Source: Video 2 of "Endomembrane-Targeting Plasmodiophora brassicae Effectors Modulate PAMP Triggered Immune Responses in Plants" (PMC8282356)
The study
P. brassicae is an intracellular parasite that causes clubroot disease in crucifer plants. The authors select candidate effectors (proteins the parasite may secrete into plant cells), express each one in Nicotiana benthamiana leaves, and ask where it goes in the cell and whether it alters triggered cell death.

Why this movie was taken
It follows one candidate, PbPE17, in living leaf epidermal cells. The protein has three ankyrin repeats and a predicted BTB domain. It is expressed without its signal peptide, from the 35S promoter, fused to GFP (green). The same leaf expresses a cis-Golgi marker, GmMan1(1-49)-mCherry (red); where green and red overlap, the merge looks yellow. Leaves were imaged live on a confocal microscope (40x water objective) 2-3 days after Agrobacterium infiltration. The movie is a single merged panel of 20 frames. Frame interval and scale are not given, and no clock or scale bar is visible in the frames checked.

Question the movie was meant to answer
Where is the GFP-tagged protein in the cell, and how does its signal relate to the Golgi marker over time?

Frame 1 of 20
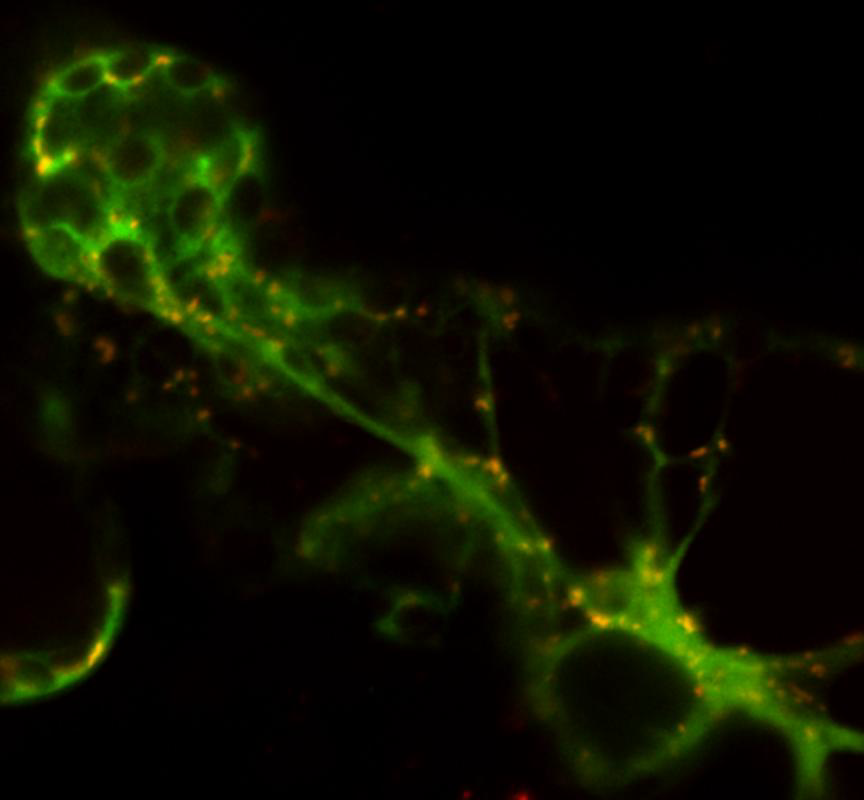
These are leaf epidermal cells, in which a large central vacuole normally confines the cytoplasm to a thin cortical layer and strands crossing the vacuole. Plant Golgi is dispersed as many separate stacks, which in other plant cells travel along actin, driven largely by myosin XI, through streaming cytoplasm. Without its signal peptide, PbPE17-GFP should be made in the cytosol rather than enter the ER, so any Golgi association would probably be with the stacks' outer face. Its ankyrin repeats and predicted BTB domain suggest protein binding. The movie tests whether its signal stays with stacks as they move.

At this moment PbPE17-GFP fills the cytoplasm, from thick strands to fine threads bridging dark vacuolar space. It surrounds small round bodies, probably plastids or vacuoles, in a rounded cytoplasmic mass. A larger dark compartment also excludes it; this could be a vacuole lobe or a nucleus, and no nuclear marker decides. The mCherry-marked stacks are scattered along strands and clustered in dense cytoplasm, consistent with an intact, dispersed Golgi. Many overlap GFP, and some on thin threads look orange, hinting at GFP at the stack itself. Surrounding cytosol could produce the same overlap, so one frame cannot establish recruitment.

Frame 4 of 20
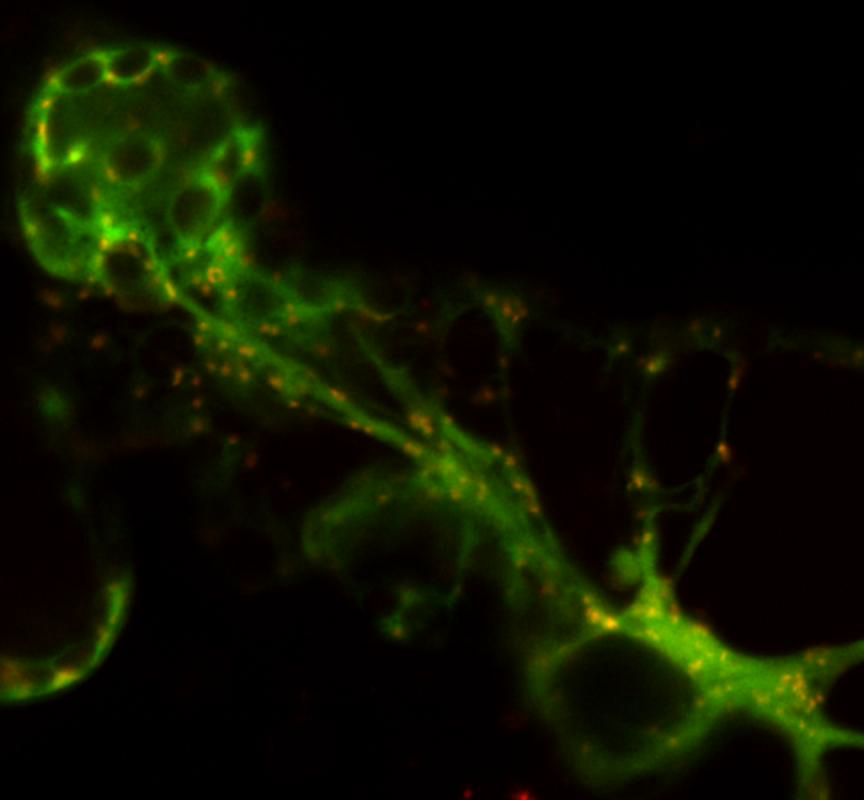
The cytoplasm is streaming and rearranging its transvacuolar strands while the cell's larger compartments stay put. The thick strand leaving the rounded mass broadens by the second frame, then separates into parallel strands dotted with Golgi stacks. Near the large dark compartment, a GFP-filled bulge swells from the cytoplasmic junction, and the fine threads beside it reconnect. Actin bundles sliding, splitting and merging under myosin-driven flow probably cause this, although actin is unlabelled and strands could also shift through the focal plane.

Stacks change position along the strands from frame to frame, but they are too similar and too widely spaced in time to follow individually. PbPE17-GFP fills the new strands and the bulge, including stretches with few or no stacks, so a large pool lies away from the Golgi, in the cytosol or on the ER that runs through it. Stacks on fine threads carry about twice the GFP of the adjoining thread. This fits PbPE17 binding at moving stacks, but cytoplasm locally thickened around each stack would look similar.

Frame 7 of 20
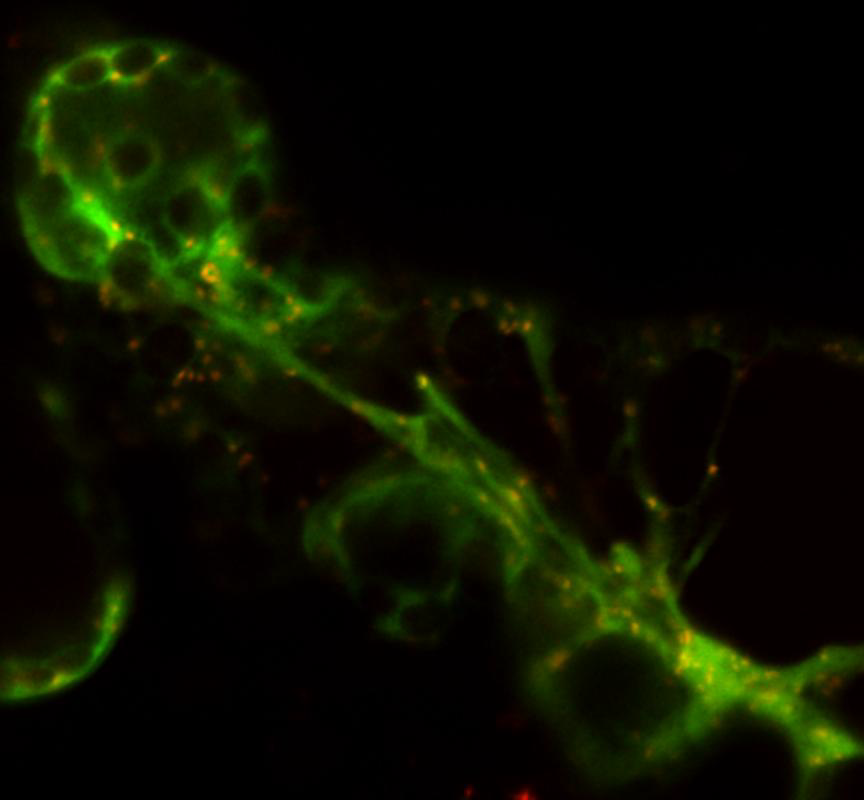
The cytoplasm keeps shifting between strands, and both thin connections and thick routes are being remodelled. The upper strand that reached toward the rounded mass now ends in a tip carrying a Golgi stack; it has probably retracted or left the focal plane. The double crosslink between the fine threads collapses into a single arc, which is still faintly present at the end. The bulge appears detached in the third frame but has strands beside it again in the next, so it was probably still connected out of plane. Above the dark compartment, dense cytoplasm loosens into a mesh of strands and stacks, presumably through myosin-driven flow and bundle rearrangement.

PbPE17-GFP brightens in a streak within the rounded mass where stacks are sparse, which again points to a mobile pool away from the Golgi. Stacks in dense cytoplasm carry more total GFP than those below the rounded mass, so surrounding cytoplasm explains part of the overlap. It does not explain all of it: stacks on nearly invisible threads are local GFP peaks, almost twice as bright as the thread beside them, which favours some association with the stack.

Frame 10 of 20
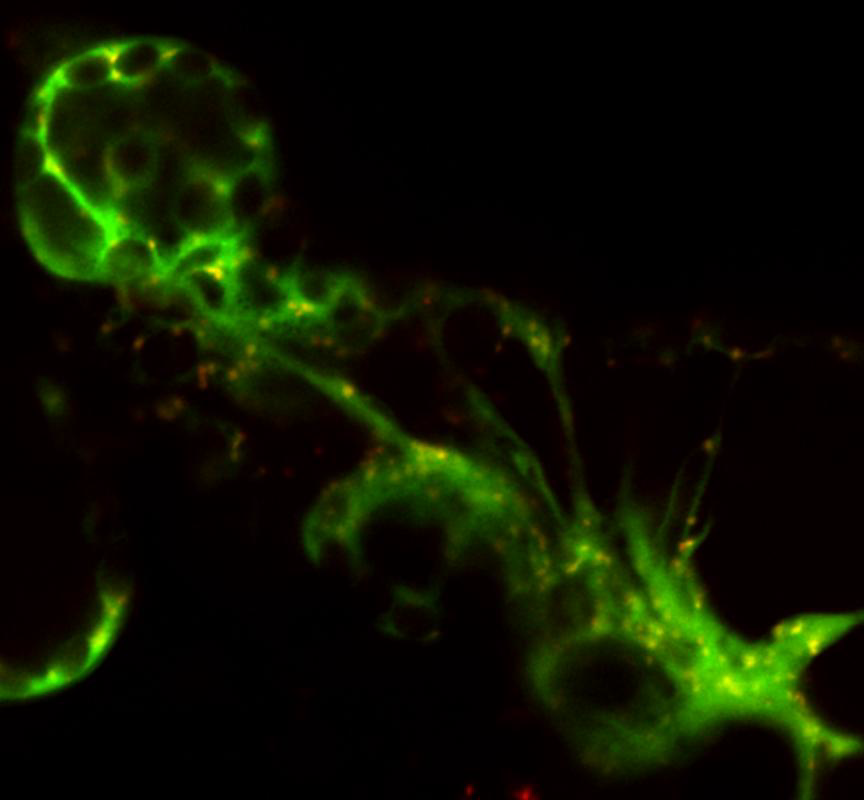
The cytoplasm is gathering into the junction beside the large dark compartment and redistributing among the strands that meet there. The thick parallel strands first merge and take in the bulge, then fan apart again, while the curved link between the fine threads is lost. More cytoplasm also lines the arched compartment nearby. In the rounded mass, the streak narrows to a taut strand as the middle loses GFP and darkens. The large compartments barely move sideways, so this looks like local streaming and bundle remodelling rather than whole-cell drift, although a slow change of depth could contribute to the clearing.

Golgi stacks enter or shift along the fine threads, some as elongated pairs aligned with the thread, probably because they moved during the scan. Total GFP at a stack is modest on these threads and strong in the crowded junction, so surrounding cytoplasm sets much of the overlap. Yet PbPE17-GFP also peaks at the stacks themselves: about twice the adjoining thread, and nearly 30% above nearby dense cytoplasm. This supports association with stacks, though locally thick cytoplasm or mCherry leaking into the GFP channel could add to it. GFP also brightens abruptly in the separate cytoplasmic band in the last frame, so part of that increase is probably focus or detection rather than accumulation.

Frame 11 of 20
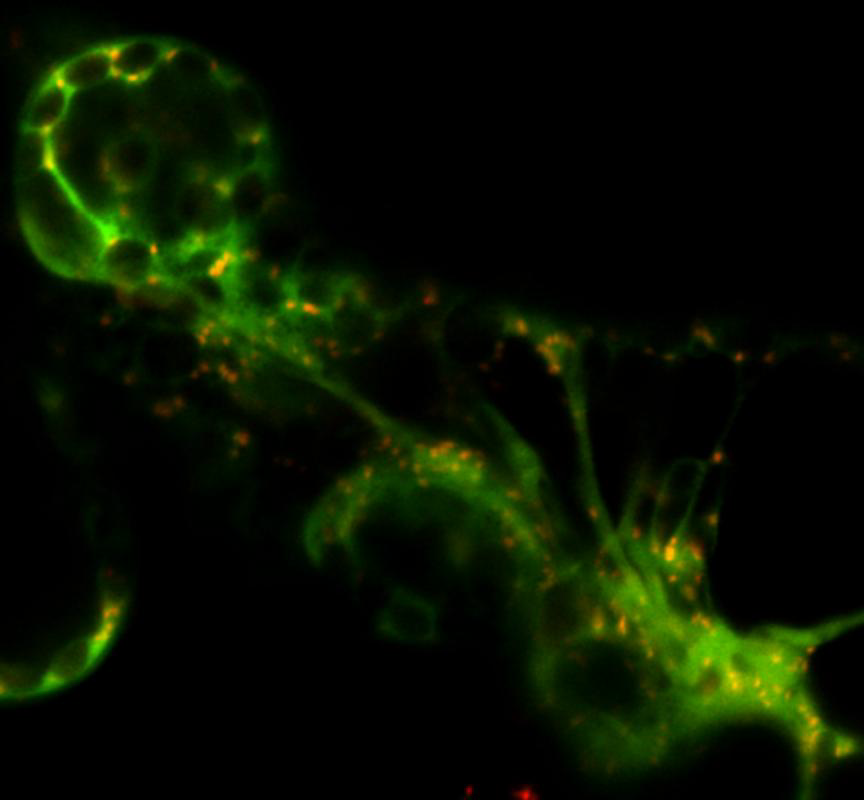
The streaming cytoplasm reshapes the strands around the junction again. The side arm leaving it, thick and loaded with Golgi stacks before, is now thin and nearly free of them, so its contents have probably flowed away or left the focal plane. The long strand from the upper cytoplasm becomes a more continuous route into the junction, while stacks crowd at the base of the fine threads. A curved link between those threads is visible again, so the earlier loss may have been a shift out of focus rather than a break.

PbPE17-GFP falls back across the field from the previous peak, even in the separate cytoplasmic band, suggesting that much of that brightening was focus or detection. The mCherry background is also displayed darker in this frame, so the changed look of the stacks is not evidence that GFP left them. Stacks in dense cytoplasm still hold nearly 30% more PbPE17-GFP than their immediate surroundings, the same relative excess as before the fall. The general signal and the stack signal therefore scale together, which fits a detection change and leaves both a widespread pool and a stack-associated fraction in place.

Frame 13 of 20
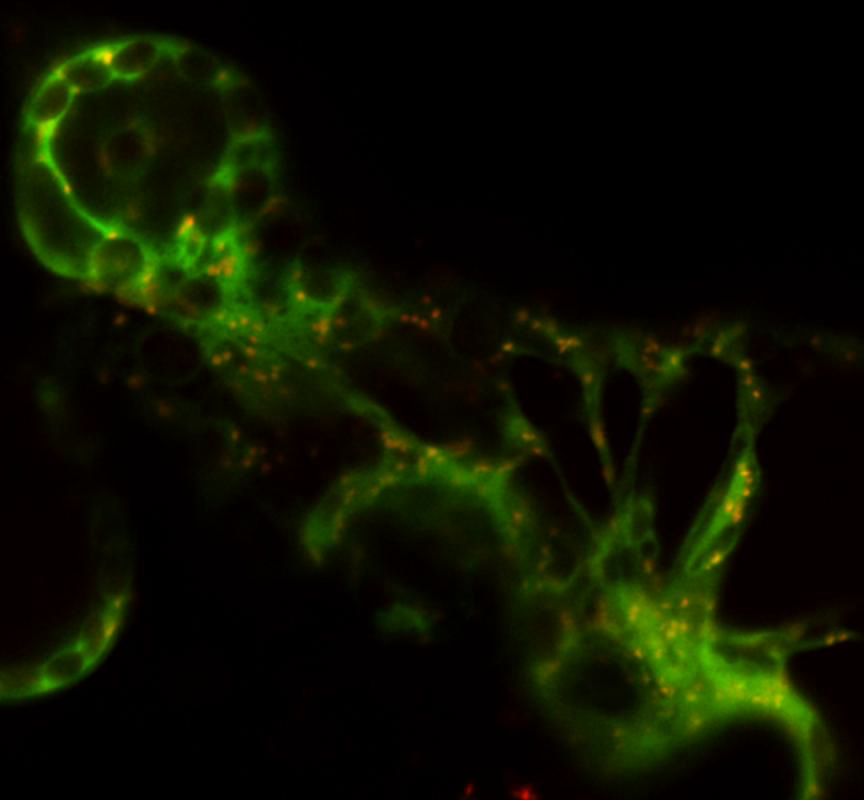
The cytoplasm is turning a fine thread into a major transvacuolar route. Cytoplasm rich in PbPE17-GFP first thickens the thread partway out from the junction, then fills a spindle-shaped strand carrying a row of Golgi stacks and reaching the upper cortical layer. That order suggests outward flow, probably along actin bundles that merged there, but no stack can be tracked to prove it. The cortical layer where the strand lands also thickens and gains stacks, while the older strand from the upper cytoplasm gives way to several thinner ones. The side arm now looks forked, with stacks back near its end.

PbPE17-GFP and the stacks arrive in the strand together, yet GFP is continuous between stacks and also fills stack-free stretches, so bulk streaming explains most of their shared movement. The continuous part could be soluble in the cytosol or held on ER carried in the strand. Total GFP at stacks is higher where cytoplasm is thick, but stacks remain local GFP maxima in both thick cytoplasm and thin threads, so a stack-associated fraction probably travels with them.

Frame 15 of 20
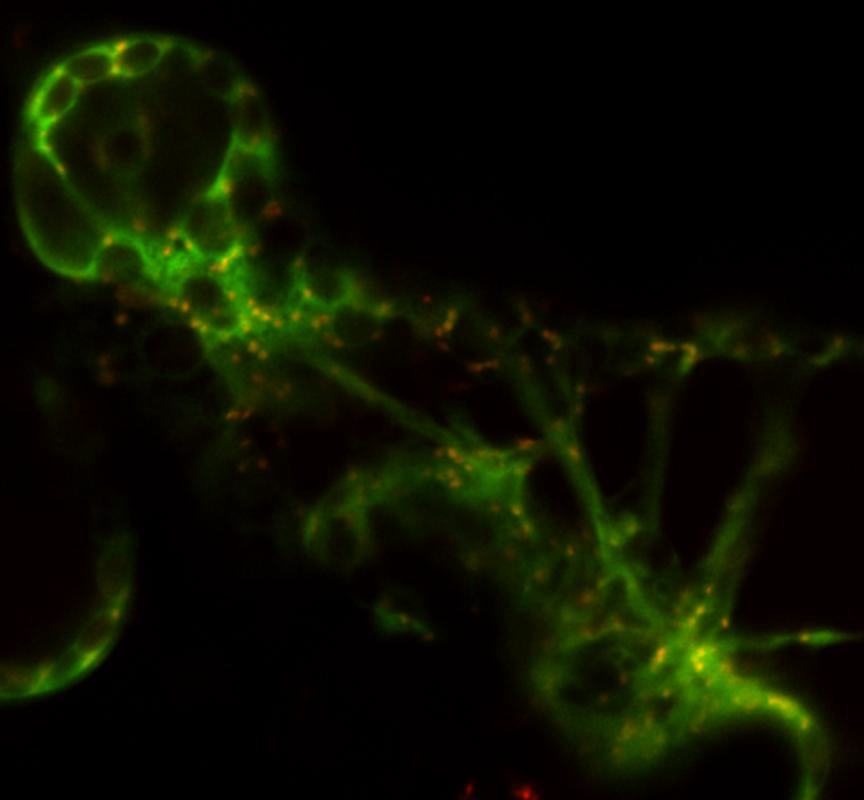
The cytoplasm is switching its main route across the vacuole again. The thick strand first splits lengthwise, its row of Golgi stacks broken into two clusters, then becomes diffuse and almost free of stacks. Meanwhile the separate fine threads beside it give way to one thicker strand running from the upper cortical layer into the junction, probably as actin bundles zip together. Stacks crowd where the strands meet the junction. Cytoplasm just above the dark compartment thins, while fine stack-bearing cytoplasm now crosses the compartment itself. Flow could explain this redistribution, but the focal plane may also be cutting through cytoplasm that overlies the compartment, and stacks could have left focus in the blurred strand.

The new strand is more informative because it is fairly sharp: PbPE17-GFP runs evenly along it although it carries few stacks. GFP also fills a swelling on the side arm with little mCherry. The protein therefore spreads through cytoplasm without needing stacks nearby, whether dissolved in cytosol or on ER. Crowded stacks at the junction lie in dense cytoplasm, so overlap alone does not show recruitment; their modest GFP excess over that cytoplasm is what hints at it.

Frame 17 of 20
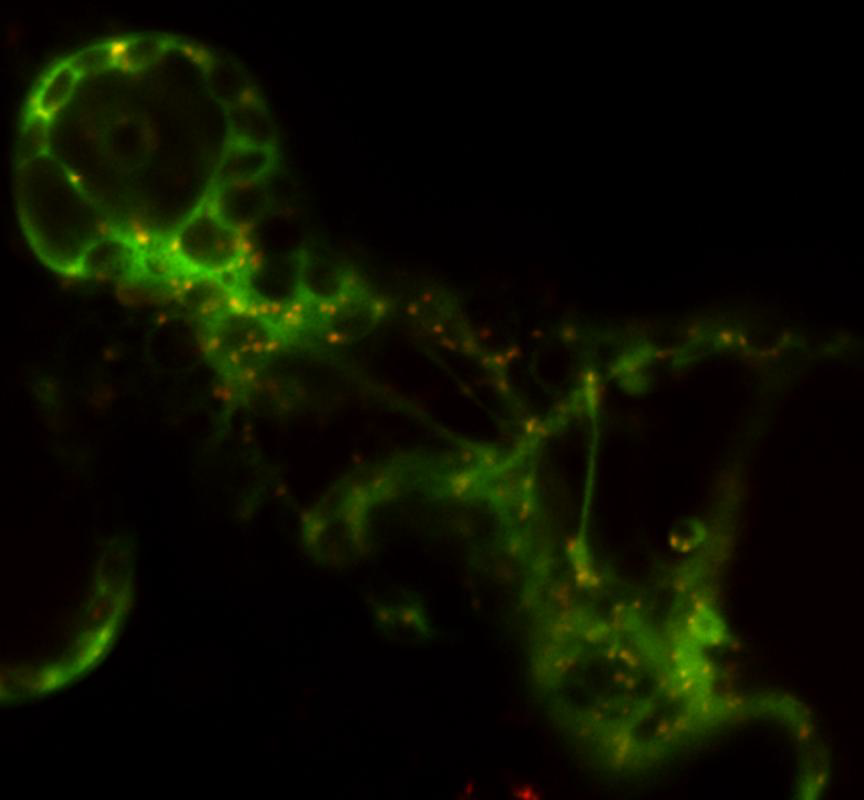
The cytoplasm is moving as a bulky parcel along its strands, and the routes across the vacuole are rebuilt around it. The diffuse outer strand first swells into a bright loop packed with Golgi stacks, then becomes faint as a dense mass appears nearer the junction. This suggests that the parcel flowed inward, although it could have left the focal plane. The side arm shortens to a stub and disappears. The thick strand beside it thins and is replaced by one taut thread, while a broader link forms from the arched compartment to the upper cortical layer, probably by actin bundles merging.

PbPE17-GFP runs along the taut thread, whose stacks collect mainly at its two ends, and fills a rounded cytoplasmic swelling near the cortex with few stacks. A new ring, perhaps cytoplasm around a small vacuole or plastid, has stacks on one side and GFP extending around the other. These partial separations again show a pool that does not depend on stacks, in cytosol or on ER, without excluding a further fraction bound to the stacks.

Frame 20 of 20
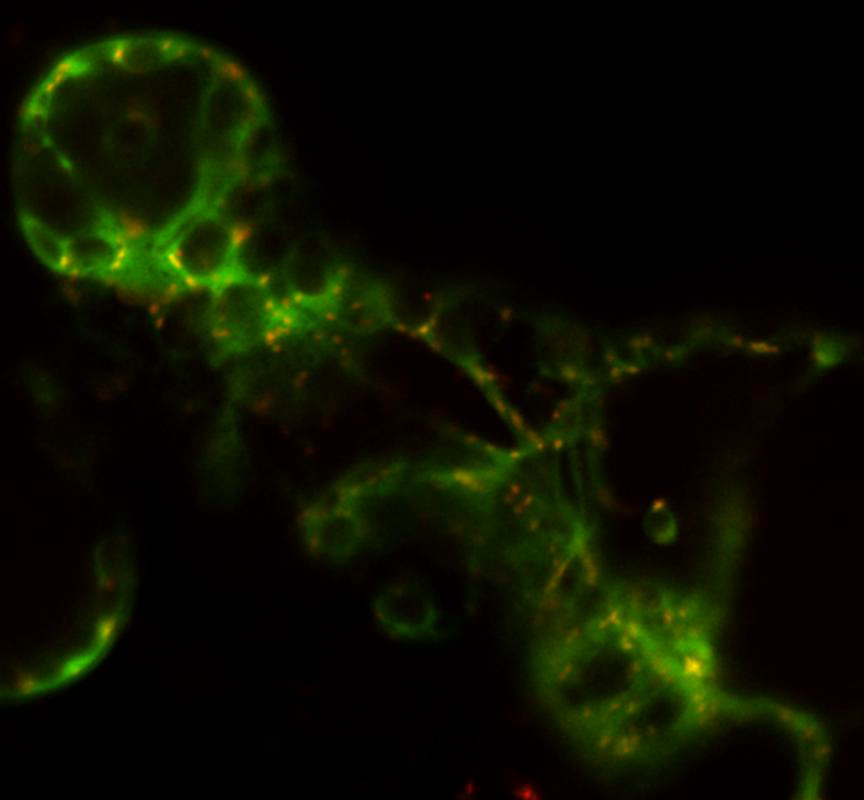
The cytoplasm rebuilds the outer route across the vacuole and then loses it again. A thick strand extends from the junction, ends first in a blunt tip, then reaches the upper cortical layer with fibrils along its length, and finally turns diffuse. This order suggests outward flow along actin bundles, then dispersal or a shift out of focus. The taut thread gives way to several fine parallel threads, while a strand from the upper cytoplasm fills with elongated Golgi stacks.

PbPE17-GFP fills the outer strand, which has few stacks, and a solid round body in the vacuolar space that is gone one frame later. This may be the rounded swelling seen near the cortex, now deeper in the vacuole and connected out of plane; in Arabidopsis, mobile spherical vacuolar bulbs hold cytoplasm between folds of tonoplast [PMC4411111]. GFP also outlines a nearly stack-free ring below the arch. The small ring noted earlier shifts along the outer strand and back; it ends with mCherry at one pole and GFP mainly opposite. Across the movie, most PbPE17-GFP lies in a mobile pool spread through the cytoplasm, in cytosol or on ER. Stacks also stay local GFP peaks to the end, so partial Golgi association is supported, though without single-label controls it is not proven.

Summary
These *N. benthamiana* epidermal cells carry their cytoplasm in a cortical layer and strands crossing the vacuole. Actin and myosin XI, known from other plant cells to drive streaming, probably move it here. PbPE17-GFP, lacking its signal peptide, fills this cytoplasm; mCherry marks dispersed Golgi stacks. Times are frame numbers because no interval is given.

At frame 1 a thick strand links the rounded mass to a junction beside a large dark compartment. By frame 7 it has split into parallel strands and fine links are being remodelled. Cytoplasm gathers at the junction by frame 10, when GFP peaks across the field, and the signal falls back at 11; detection or focus probably explains most of that pulse. One thread becomes a thick outer route at 13, which is diffuse by 15 as another strand thickens. A cytoplasmic parcel appears to flow inward at 17, and by 20 the outer route has been rebuilt and is diffuse again. Stacks shift throughout and the Golgi stays dispersed, so streaming continues in cells expressing the protein.

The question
The movie answers this partly. Most PbPE17-GFP is cytoplasmic: it is continuous along strands and around small round bodies (frame 1), and fills a strand with few stacks and a swelling with little mCherry (frame 15). Total overlap with the Golgi follows local cytoplasm, and bulk streaming explains most shared movement. But stacks are also local GFP peaks in every frame: about 26% above surrounding dense cytoplasm, and about 1.7 times the adjoining thread on fine threads, where stack-free stretches show no such peak. This supports a Golgi-associated fraction. In the companion movie with an ER marker, the same protein follows ER tubules and also forms bright puncta with little of that marker, so the widespread pool may be partly on ER rather than freely soluble. Locally thick cytoplasm and mCherry leaking into the GFP channel remain alternatives for the peaks; free-GFP and single-label controls would separate them.

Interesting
1. The rounded mass clears centrally: cytoplasm and small bodies fill it at frame 1, most of the clearing falls between frames 5 and 13, and by 20 they line its edge and base around a dark space with one faint ring. A vacuole lobe may be expanding, or focus may have drifted. I am confident of the change, not its cause. A tonoplast marker, plastid autofluorescence and z-stacks over time would decide.

2. The large dark compartment at the junction is smooth at frame 1, fills gradually from about frame 7, and appears as two dark spaces separated by stack-bearing cytoplasm at 20. Cytoplasm may be crossing a vacuole lobe or covering a nucleus. The rounded mass clears over an overlapping period, so a slow change of depth could contribute to both. If it is a nucleus, PbPE17-GFP is largely excluded from it. Confidence in either identity is low; nuclear and tonoplast markers would test it.

3. A small GFP ring in the vacuolar space has mCherry at one pole (frame 20). It could be cytoplasm around a plastid or small vacuole with an attached stack, or a cross-section of a bulge. The polarity is clear in that frame, its meaning uncertain. Fast z-stacks with plastid and tonoplast markers would distinguish these.

